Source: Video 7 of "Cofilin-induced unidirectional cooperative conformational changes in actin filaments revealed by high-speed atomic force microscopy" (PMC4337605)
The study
The authors use high-speed atomic force microscopy (HS-AFM) to watch purified actin filaments while the actin-binding protein cofilin acts on them. There are no cells. Rabbit skeletal muscle actin filaments lie on a positively charged lipid bilayer on mica, and human cofilin 1 (His-tagged unless otherwise stated) is added in solution.

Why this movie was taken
It is one of several recordings of filaments exposed to cofilin, here 75 nM in F buffer (pH 6.8) with 1 mM ATP. It is a single panel, 200 by 120 pixels, with no fluorescent marker. Colour shows surface height (Z-scale 0–12 nm), with brighter meaning taller. Imaging was at 2 frames/s (0.5 s per frame) and playback is 5 frames/s; 117 frames make about 58 s. Where arrowheads are drawn, white ones mark cofilin clusters and coloured ones mark positions the authors scored. No clock or scale bar is visible in the first and last frames. The time of cofilin addition relative to the first frame is not stated.

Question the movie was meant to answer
What happens to actin filaments in the presence of cofilin, and if they change, where along their length and when?

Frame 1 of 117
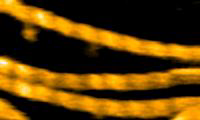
Purified actin filaments lie side by side on a charged lipid bilayer, and in this frame they are still continuous wherever they can be followed. Each filament consists of two strands of actin subunits wound around each other, so its height rises and falls at every crossover, normally about every 36 nm. The regularly spaced taller bands report that helix.

Cofilin binds between neighbouring subunits, preferring ADP-actin. Known work shows that it binds cooperatively into clusters, overtwists the helix and shortens the crossover spacing by about a quarter (PMC11296705). Decorated stretches also stand taller, so height can reveal cofilin without a label. The strain between decorated and bare actin is thought to promote severing, and the movie can test whether breaks occur inside clusters, at their edges or elsewhere.

The middle filament already carries a candidate: two neighbouring crossovers near the middle of the field stand taller than those on either side, sit about a fifth closer together, and end abruptly at a low stretch on one side. The upper filament has a still taller single spot. One frame cannot separate either from adsorbed protein or an irregular helix. Near one end of its visible length, the middle filament changes from a banded helix to a tall ridge beside a lower strip, possibly a defect or a closely apposed second structure. Small particles beside the upper filament are probably stray protein.

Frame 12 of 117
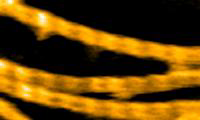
The filaments stay unbroken over these 5.5 s, but protein is accumulating on and between them. The tall spot on the upper filament stays in place and well above the other crossovers in every scan, which fits a small cofilin cluster better than an ordinary crossover. It flickers, standing as tall in the first two seconds as at the end, and it has not lengthened. The stray particle has touched the filament just below it since about 1 s and could contribute to its height. The tall pair on the middle filament and the peak on the lower one also persist without spreading. Elsewhere the helical banding continues, so most of the actin is probably still bare.

Material settles between the upper and middle filaments at about 3.5 s and stays, forming a bridge where they run closest. About a second later another patch appears beside the middle filament and soon nearly spans the gap to the lower one. These could be loose actin, short oligomers or cofilin aggregates caught in narrow gaps; height alone cannot identify them. Neither patch is evidence of severing.

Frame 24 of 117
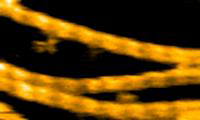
The filaments remain continuous through these 6 s, and no cofilin cluster is clearly growing. The tall spot on the upper filament goes on flickering, fading and recovering from one second to the next, but even when low it stands above the ordinary crossovers. A growing cluster should spread to neighbouring subunits, and this one does not. The particle below it moves off the filament side, yet the spot stays, so the particle is not its main cause. A small, steady group of bound cofilins or an irregular crossover whose height varies from scan to scan both remain possible. The tall spot on the lower filament has not clearly spread either, and the middle filament's tall pair keeps its height and close spacing.

The loose protein is mobile. The patch attached to the middle filament separates and now rests against the lower one, while the bridge between upper and middle filaments retreats and re-forms, so neither is a firm crosslink. At 75 nM, cofilin is probably still limited by the slow, cooperative start of clusters.

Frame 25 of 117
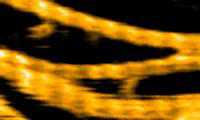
The actin filaments remain intact over this half second, with no new break or spreading cofilin cluster. The upper and middle filaments, with their attached material, move together while keeping their shape, and the lower filament turns ragged and broad. That fits a jump of the sample or scan during this frame, so the lower filament's thickening should not be read as cofilin binding.

Along the upper filament, peaks at regular intervals stand out together, at the same places along its length as before. Cofilin would be expected to raise isolated stretches that then spread, so these are more likely helix crossovers recorded more sharply. The tall spot on that filament rises with them and stays about as far above its neighbours as before, so the sharpening says nothing against its being a small cluster.

The loose patch now spans the gap between the middle and lower filaments. It may have reattached, but the gap is stretched by the same jump, so a new link is uncertain.

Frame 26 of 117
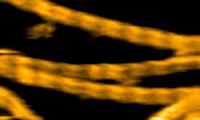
The filaments come through the jump unbroken, and no tall stretch has spread. The lower filament is again a narrow, smooth-edged, banded helix, which confirms that its thickening half a second ago was distortion rather than decoration.

The sharp peaks along the upper filament have dropped together, leaving shallow helical banding, and the tall spots on the upper and lower filaments have sunk too. Cofilin could not plausibly leave so many separate sites in one frame, so a change in how the tip tracked the surface explains this better. Because it lowered everything, it does not argue against a cluster at any one site. The middle filament makes the point: its pair of tall crossovers still stands out, sharply bounded by a low stretch, as a small group of bound cofilins would.

The loose patch is now squeezed into a much narrower gap, against the middle filament and close to the lower one. Its apparent bridge was therefore probably stretched by the jump. The tall structure joining the lower filament near the field's edge is probably a neighbouring filament shifted into view, not newly bound cofilin.

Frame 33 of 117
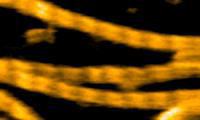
The three main filaments stay continuous through these 3.5 s, and no cofilin-decorated stretch is spreading. The upper filament regains its tall spot within half a second and keeps it, with some flicker, while its other crossovers stay shallow. An isolated, persistent peak allows a few bound cofilins there, though it is not lengthening as cooperative binding should make it. The stretch of this filament nearest the field's edge has been partly out of view since the jump.

The middle filament deserves equal attention. A low stretch meets a taller one at an abrupt step, and the two tall crossovers there remain about a fifth closer together than those on either side. Greater height with a shorter half helix is what overtwisting by cofilin predicts, so this is probably a small cluster. It was there from the start and has not moved, so a structural irregularity remains possible.

The loose patch stays attached to the middle filament, while its contact with the lower one comes and goes. The particle below the upper filament gains a thin, intermittent tether; both probably remain weak associations.

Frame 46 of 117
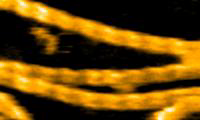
The filaments stay unbroken through these 6.5 s, but the upper one gives better evidence of cofilin. Its long-lived tall spot persists, and the neighbouring crossover toward the field's edge joins it: first raised at about 19 s, uncertain for two seconds, then as tall as the old spot from about 21 s. Before the jump, at about 12 s, this crossover was fully in view and no taller than ordinary ones. Between then and now it was partly cut off by the field's edge, so the exact onset is uncertain. The two crossovers are about 15% closer together than those farther along. A small cluster extending by cooperative binding would produce both changes. Other crossovers sharpen briefly in some scans but do not stay tall.

The middle filament's step between low and tall stretches has not moved, so nothing there shows cofilin spreading.

The loose particle beside the upper filament loosens into lobes, separates into pieces by about 4.5 s, then regroups as a bent chain. It is probably a weakly held group of proteins, possibly actin oligomers, rather than a fragment cut from a filament, since no filament has lost a piece.

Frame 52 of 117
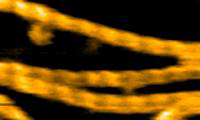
The upper filament's case for a small cofilin cluster strengthens over these 3 s. Its two neighbouring tall crossovers stay raised in every scan, while the crossovers farther along, which had sharpened with them, sink back to shallow banding. Better tip tracking alone would not favour the same pair so consistently. The pair is also still about 15% closer together than the other crossovers, as overtwisting by cofilin would predict. No further crossover on the side in view has joined, so the cluster is small.

On the middle filament, the short tall stretch of two crossovers stands out against lower actin on both sides, with the same height, spacing and boundaries as at the start of the movie. It is a stable candidate cluster rather than a growing one.

The loose chain beside the upper filament compacts and touches it below the tall pair, and a faint patch seen intermittently since the start shows again farther along. No filament breaks, so any bound cofilin has not yet severed.

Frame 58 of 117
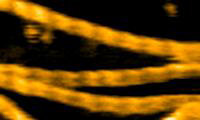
The filaments stay unbroken through these 3 s, and the possible cofilin cluster on the upper one neither spreads nor clearly disappears. Its two tall crossovers persist for about 2.5 s, then sink somewhat in the latest scan, the one nearer the field's edge more. No third crossover joins them. Cooperative binding should recruit cofilin at the cluster's edges, so a few bound molecules, perhaps exchanging with solution, remain possible, but one lower scan is within the earlier flicker.

On the middle filament, the short tall stretch keeps its boundaries until the contrast softens in that same scan. Poorer tip tracking could explain both changes.

The loose protein changes more. The patch bridging the middle and lower filaments vanishes within half a second and stays away, leaving both filaments intact, so it was only weakly held. The chain beside the upper filament loosens into two pieces, and a new particle lands on bare lipid across that filament. Its source is unseen; no filament shows a matching gap.

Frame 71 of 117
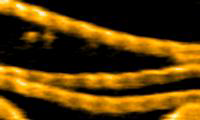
The actin filaments remain unbroken over these 6.5 s, and the tall pair on the upper one continues to look like bound cofilin. It regains its height in the very next scan, and though it dips for a scan or two later, it never falls to the level of ordinary crossovers, so the earlier sinking was not lasting loss of cofilin. The next crossover, at the field's edge, also comes partly into view and looks tall. It was tall at the start of the movie too, before the jump cut it off, so it is returning to view as the sample drifts rather than showing new spreading. Together these may belong to one decorated stretch that runs out of the field. Fine peaks sharpen elsewhere in some scans, but the crossover spacing there stays ordinary, while the pair remains about 15% closer, which supports cofilin-induced helix shortening.

On the middle filament, the taller stretch returns in the same place without lengthening. The particle that had landed on bare lipid is gone within a second, while the two-part group repeatedly touches the upper filament and separates, so both were weakly held.

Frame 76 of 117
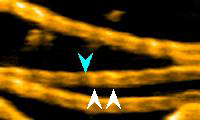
The middle filament is still intact over these 2.5 s, and its short taller stretch is now identified as bound cofilin: the authors' white arrowheads mark the two neighbouring raised crossovers there as clusters. Those peaks keep their positions without recruiting a third, so the decorated region is small and stable at this time scale. The upper filament's tall pair persists unmarked.

The scored position lies just outside the cluster, at the long-lived step where taller actin meets a lower stretch. I earlier considered a structural irregularity; a boundary between decorated and apparently bare actin now seems likelier. Strain from mismatched twist and stiffness probably concentrates there. The filament is low at the mark, as it has been throughout, and no gap has opened.

In the latest scan a new peak rises on the upper filament, near the middle filament's crowded end, at a crossover that had been ordinary until now. It could be a first few cofilins binding, but one scan cannot show that. A new particle also lands on bare lipid across the upper filament in the last second, with no filament visibly broken to supply it.

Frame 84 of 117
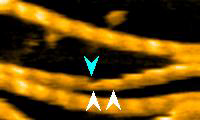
The middle filament abruptly gives way at the edge of its cofilin cluster, the first sign of severing. For about 3.5 s it holds its smooth curve and the two decorated crossovers stay in place without recruiting a third. Then, within one 0.5 s scan, it sags toward the lower filament, narrows, and forms a sharp bend at the scored boundary, with a notch cut into its side. The upper and lower filaments barely move, so this is not another whole-field jump.

Two fairly straight arms meeting at a point suggest that the filament has lost its stiffness there, as if subunit contacts between decorated and apparently bare actin have failed. No clear gap crosses the filament yet, so it may be partly broken, or severed with its ends still touching. The tip could have helped to displace a weakened site. The sagging also blurs the cluster's own peaks, so their lower contrast need not mean that cofilin has left.

On the upper filament, the new peak fades for about 1.5 s and returns in the last few scans. That is how a few cofilins binding, leaving and rebinding would look, though the marker-free height cannot prove it.

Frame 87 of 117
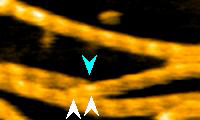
The middle filament is now severed: its two sides have come out of line at the scored boundary and slid past each other. Within one 0.5 s scan, the arm carrying the cofilin cluster shifts about one crossover lengthwise, so its marked peaks now lie alongside the end of the apparently bare arm, between it and the lower filament. That overlap then holds for the remaining second. An intact filament could bend but could not overlap itself this way, so the earlier notch probably was failing subunit contacts, even though no open gap has appeared.

Both marked peaks travel with the same fragment and keep their short spacing, so the cut lies just outside the cluster rather than through it, and cofilin apparently stays bound after severing. This supports strain at the junction between decorated and bare actin, although tip force could have helped. The quick slip probably released bending or twist stored in the filament, and the bilayer and lower filament then hold the new ends close. Filament polarity is not visible, so which fragment gained the barbed end is unknown; other work finds that clusters sever more readily on their pointed-end side (PMC7961102).

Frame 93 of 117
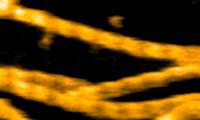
The severed middle filament neither rejoins nor comes further apart over these 3 s. After the rapid slip, its two fragments keep nearly the same overlap, with the cofilin-bearing end wedged between the bare arm and the lower filament. The charged bilayer and the crowding by neighbours probably hold both fragments in place, whereas in free solution they could diffuse away.

Neither new end visibly shortens, so subunit loss is too slow or too small to detect here. The bare arm's end looks lower and ragged for about a second, then becomes a smooth taper again. That fits a loosely held tip moving during the scan better than net disassembly.

The arrowheads are gone for the last 1.5 s, but two raised peaks near the other fragment's end are still visible in the latest scan. Cofilin therefore probably stays bound without spreading. The upper filament, despite its flickering tall pair, remains intact, so a tall spot alone does not predict a prompt break.

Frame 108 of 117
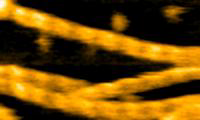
The severed middle filament stays as two overlapping fragments over these 7.5 s, with no rejoining and no second break. The cofilin-bearing end remains between the bare arm and the lower filament, and neither end measurably shortens, so severing here is not followed by rapid disassembly.

The raised peaks near the cofilin-bearing end are visible for about the first 5 s, then become less distinct, and in the latest scan the clearest peak lies farther back along that arm. Cofilin may be leaving, but the streaked edge of the arm suggests that it moved during the scan, so lost contrast is equally likely.

The upper filament keeps its tall pair, and the peak that arose near the middle filament's crowded end just before the break now stays raised in nearly every scan, without spreading. Its lasting rise at one crossover, while its neighbours stay ordinary, fits a newly formed small cluster. The filament does not break, so binding, if that is what this is, has not led to severing within about 13 s. Loose protein keeps arriving: one particle lands on bare lipid late in the interval, and another lodges between the cofilin-bearing arm and the lower filament. Their source is unseen.

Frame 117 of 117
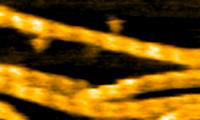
The severed middle filament ends the movie as two overlapping fragments, with neither reannealing nor measurable shortening over the last 4.5 s. On the cofilin-bearing arm, a peak near the cut end is visible again for the last 2 s, and another stands out behind it in the final scan. This supports motion blur over cofilin loss for the earlier fading, though other crossovers sharpen in that scan too, so retained cofilin is probable rather than proven.

The upper filament keeps its tall pair, and its isolated peak becomes somewhat more prominent without spreading. If these are cofilin clusters, a boundary with bare actin does not guarantee prompt severing; chance, or extra bending of the middle filament, probably matters as well. The particle on bare lipid leaves about 4 s after landing.

Overall, the one clear break came at 41.5–42 s, beside a small, stable cluster, on its apparently bare side. Severing here needed neither full decoration nor visible cluster growth, but one event cannot set a rule.

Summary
Actin filaments are two-stranded helices, so their height rises at each crossover. Known work shows that cofilin binds them cooperatively, overtwists the helix, shortening the crossover spacing by about a quarter (PMC11296705), and makes decorated stretches taller and more flexible. Strain where these meet bare actin is thought to promote severing.

For about 41 s the filaments stay continuous, despite a sample or scan jump at about 12 s. From the first frame the middle filament carries two neighbouring tall crossovers, about a fifth closer together than those on either side and bordered by lower actin. The authors mark this pair as cofilin clusters from about 35.5 s, and it does not grow. At about 41.5 s the filament bends sharply and notches beside the pair. By 42 s its arms have slipped past each other, so it is severed. The fragments then overlap for the remaining 15 s without rejoining or measurably shortening.

The upper filament gains signs of cofilin but never breaks. One crossover is tall throughout; its neighbour, ordinary before the jump, is tall from about 19–21 s; and a separate peak arises at about 37.5 s and lasts from about 40.5 s. Loose protein repeatedly lands, binds weakly and leaves.

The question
The movie answers the question partly. With cofilin present, one filament severs at about 41.5–42 s, just outside a small cluster, at its junction with lower, apparently bare actin. The long-lived step appears in frames 1 and 26, the scored site in frame 76, the notch in frame 84 and the slipped arms in frame 87. Frame 117 shows that the separation lasts.

The location is fairly clear. The marked pair's greater height and shorter spacing both support bound cofilin, but cannot prove that the low side is free of it. One break cannot establish a rule. In a no-cofilin recording from the same study, sampled through its length, I saw no clear break, but that does not exclude tip force in this event. The delay after cofilin addition is unknown.

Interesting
1. The future break site already has its tall, closely spaced pair and its step in frame 1, and neither changes before the break. If this was cofilin, as height and spacing together suggest, its boundary survived at least 41 s, making severing a slow, chance event after binding. I am fairly confident of the stability, less of the cause. Imaging from before cofilin addition, and measuring many cluster lifetimes, would test this.

2. The cofilin-bearing arm slips about one crossover within one scan, then stays put. The slip itself is clear; release of stored bending or twist is my guess, and the tip may have pushed it. Comparing straight and curved filaments at different tip forces, with and without cofilin, would separate these causes.

3. The upper filament's tall pair is about 15% closer together than its other crossovers, and a new peak forms on it during the movie, yet it stays intact. These are probably small clusters, one extending and one newly formed, whose boundaries have not yet failed. I am confident that the heights rise and last, less so that cofilin is the cause, since the authors leave them unmarked. Fluorescent cofilin imaged together with AFM could identify them, and many such boundaries would show whether local bending decides which one severs.

